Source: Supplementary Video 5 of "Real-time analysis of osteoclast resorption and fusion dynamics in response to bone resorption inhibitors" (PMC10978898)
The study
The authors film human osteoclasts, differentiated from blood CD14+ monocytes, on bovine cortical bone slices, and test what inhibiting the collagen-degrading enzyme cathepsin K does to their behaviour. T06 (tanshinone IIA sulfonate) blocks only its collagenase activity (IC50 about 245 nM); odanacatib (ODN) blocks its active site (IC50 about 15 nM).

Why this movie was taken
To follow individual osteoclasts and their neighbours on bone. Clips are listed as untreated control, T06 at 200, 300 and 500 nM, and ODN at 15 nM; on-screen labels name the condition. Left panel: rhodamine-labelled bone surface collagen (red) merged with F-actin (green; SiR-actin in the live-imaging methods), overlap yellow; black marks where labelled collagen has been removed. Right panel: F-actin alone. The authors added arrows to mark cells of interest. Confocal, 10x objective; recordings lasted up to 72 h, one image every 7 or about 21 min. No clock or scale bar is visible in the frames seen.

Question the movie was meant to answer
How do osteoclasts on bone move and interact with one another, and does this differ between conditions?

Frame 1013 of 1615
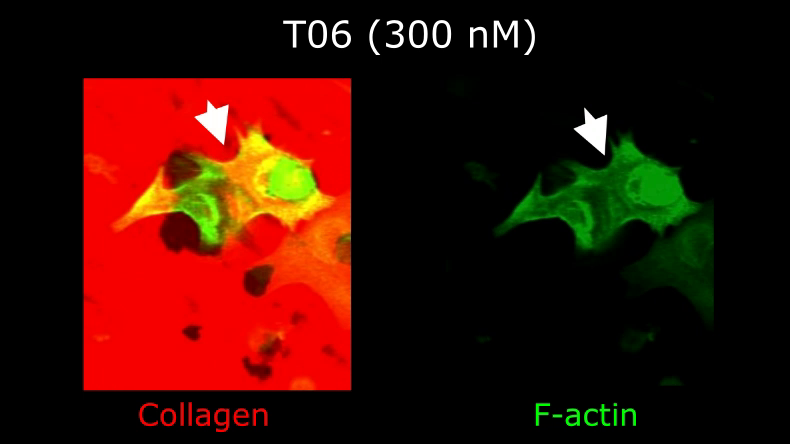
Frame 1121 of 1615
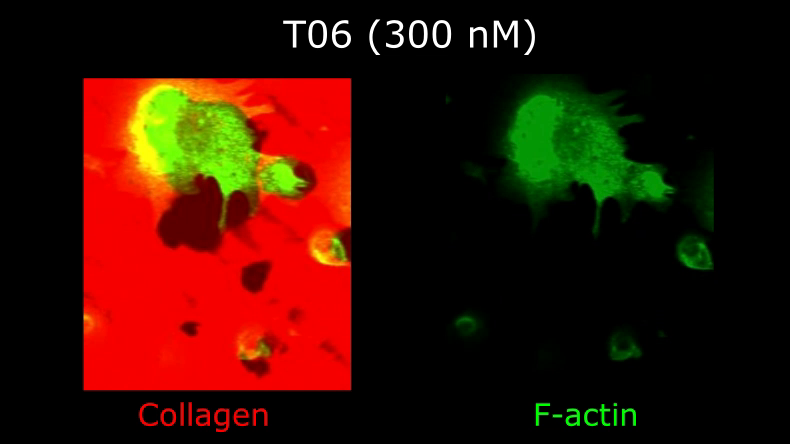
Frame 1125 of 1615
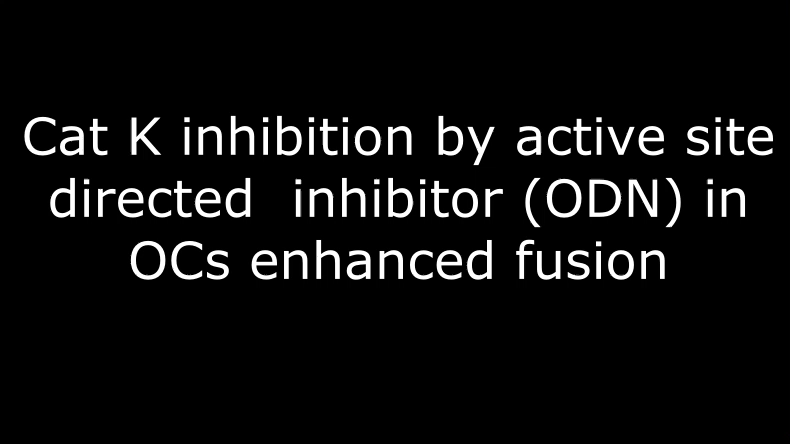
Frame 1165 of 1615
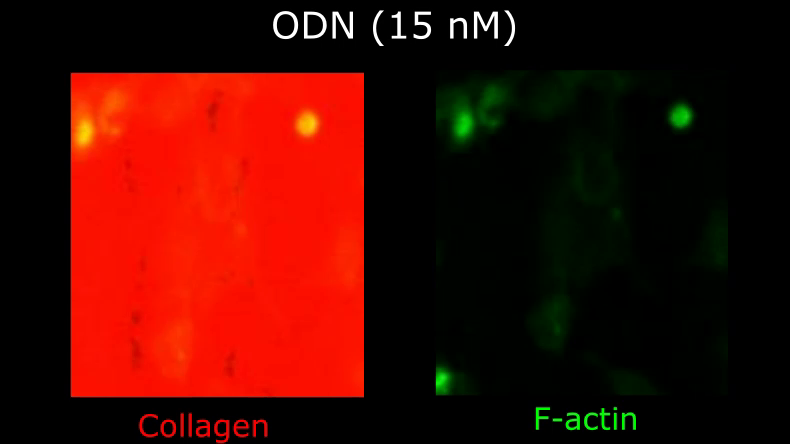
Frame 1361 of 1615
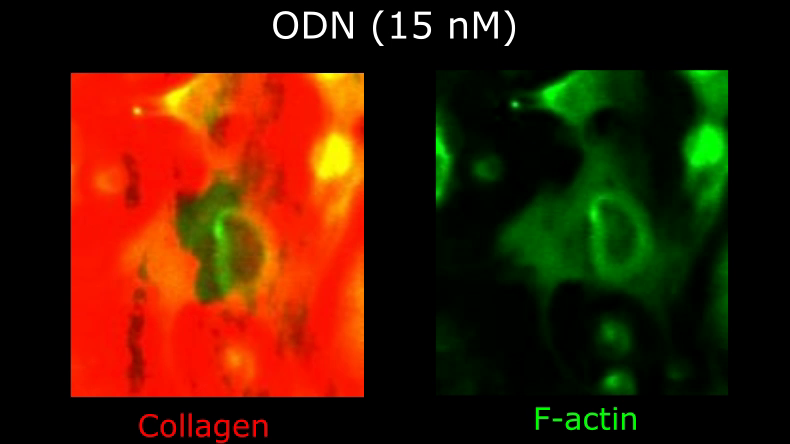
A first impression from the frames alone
Collagen loss is concentrated in a narrow gap between a dense inner actin body and an outer actin arc. Seen: at 1032 a thin outer arc lies over labelled collagen, a dense actin body lies inward, and the gap between them is poor in both F-actin and collagen label. In odanacatib a dark rim borders the dense body at 1434, and a curved line of collagen loss runs into the edge of the new crescent at 1613. Established: sealing-zone actin encloses the resorbing membrane. Inference: the working ruffled border may be squeezed into a crescent-shaped slit, with the inner actin body resting on bone already finished. This would be a distinct intermediate between a pit-mode ring and a trench-mode crescent. The alternative is that the dense body hides uneven label, because the F-actin signal saturates.

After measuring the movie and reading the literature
Osteoclast actin gap is ordinary digging-front anatomy
The thin gap between two actin structures at the front of bone-digging cells is real, but an untreated cell has it too and an earlier paper describes the same layout, and collagen loss was faster beside the inner actin than under it in only one of the two cells named.

What cannot be tested comes first. No movie carries a ruffled-border or acid marker, and the actin is saturated, so where the cell secretes at this front stays unknown.

An osteoclast digs bone beneath a membrane, the ruffled border, ringed by an actin band, the sealing zone. The first reader proposed that digging is squeezed into a slit between an inner actin body and an outer arc, with the inner body idle on finished bone.

The slit in actin is real: it appears in 4 of 4 cells profiled, all chosen because it was visible. In the T06 cell, actin dips about 6 pixels inside the edge of collagen loss, at frames 1021 to about 1045, then fades. That edge follows the inner side of the arc.

Extra collagen loss in the slit holds for 1 of the 2 cells named. In T06 the bone under the whole body is already cleared, and the small remaining difference matches the rise of red with actin in old pit floor. In odanacatib, red stayed near 136-128 under the body but fell from 202 to 106 just outside. A bright episode blurs the timing, and loss was greatest at intermediate actin rather than the lowest.

The curved line at 1613 misleads: it is a ring travelling left, with red returning behind it. Lost surface label cannot return, so some of that red is not surface label. Simple crosstalk is not enough either: old odanacatib pits gain little red under actin, and in Video 2 red fell again while actin stayed saturated. Drift could not be measured.

The layout is not shown to need a drug. One untreated trench-making cell has two actin peaks and a trough in 6 of 6 frames, with the trough cleared in 4. In Video 2 and Video 6 the gap can still carry label.

It is also described. Søe and Delaissé (2017), the nearest paper, separate the front sealing zone from 'the ruffled border and back-part' of the sealing zone and take central actin as the sign of ruffled-border formation. A review places secretion at the outer crescent and uptake at the inner. The source paper puts active cathepsin K at the inner side of the leading sealing zone, and its Fig. 6E shows the gap in this very cell. Against an easy fit, the 2017 paper describes clearing from the centre outward, whereas the odanacatib cell kept label in the centre.

I hold at about 75% that this is normal digging-front anatomy. What is left is one odanacatib cell with returning red, whose cause is unknown.

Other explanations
1. First reader: ruffled border squeezed into the slit, inner actin on finished bone, a distinct pit/trench intermediate. For: the gap is at the resorbing front; active CatK lies at the inner side of the leading sealing zone; ODN rim loses label faster. Against: central actin is conventionally ruffled-border actin; layout present in the 1 untreated trench-making cell profiled; gap often still labelled in Videos 2 and 6. Deciding test (ruffled-border or acid marker) cannot be run. About 8% as a distinct state.

2. Secretion at an outer crescent, uptake at an inner one, within one ruffled border (reviewed from Mulari 2003). For: predicts faster rim loss (ODN). Against: no secretion or uptake marker. About 40% as a contributor; compatible with the main explanation.

3. Display effect alone (crosstalk, saturation). For: T06 red rises with actin; red returns behind the ODN ring. Against: unsaturated troughs in control, gap visible in the less bright Fig. 6E, little red gain in old ODN pits. About 10% alone.

4. Labelled collagen taken up and held in the inner actin body. For: red returns inside the moving ring, 1 cell. Against: not separable from crosstalk or focus. About 12%.

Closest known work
Nearest: PMC5482982 (opened at passages), Søe & Delaissé 2017, same assay. Fig. 2 marks zone a (front sealing zone), b (ruffled border and back of sealing zone), c (rear); central actin marks ruffled-border formation; pit collagen clears centrifugally. Same: two-part actin front tied to collagen removal. Differs: no CatK inhibitor in the passages read and no gap profile. I read the legend, not the figure image.
Left as new: only profiles of the gap in 4 cells, and the returning red in 1 ODN cell, unexplained.

PMC8042231 (opened at passages), review: rear sealing zone lines the cavity; secretion and uptake as concentric zones or imbricated crescents (citing Mulari 2003, not opened).
PMC7460581 (opened at passages): kymographs of front actin and rhodamine removal; chloroquine makes rhodamine accumulate at the cell rear; different drug and place.
PMC10978898: source.
PMC4665108, PMC12266958: search hits only, not opened.

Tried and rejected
Dip-and-recover counts over whole clips (control 211, T06 152, ODN 247 px; under bright actin 4, 0, 125): total is not specific to ODN; only the overlap with bright actin is, in 1 clip. Drift: phase correlation gave erratic shifts, then crashed on a missing frame; template match poor; no drift value claimed. Loss-by-actin test: greatest loss at intermediate or high actin, against loss being greatest where actin is lowest; it also does not isolate the gap, and late windows are saturated. Crosstalk as sole ODN cause: not supported. Inhibitor-specific gap: contradicted by 1 untreated cell.

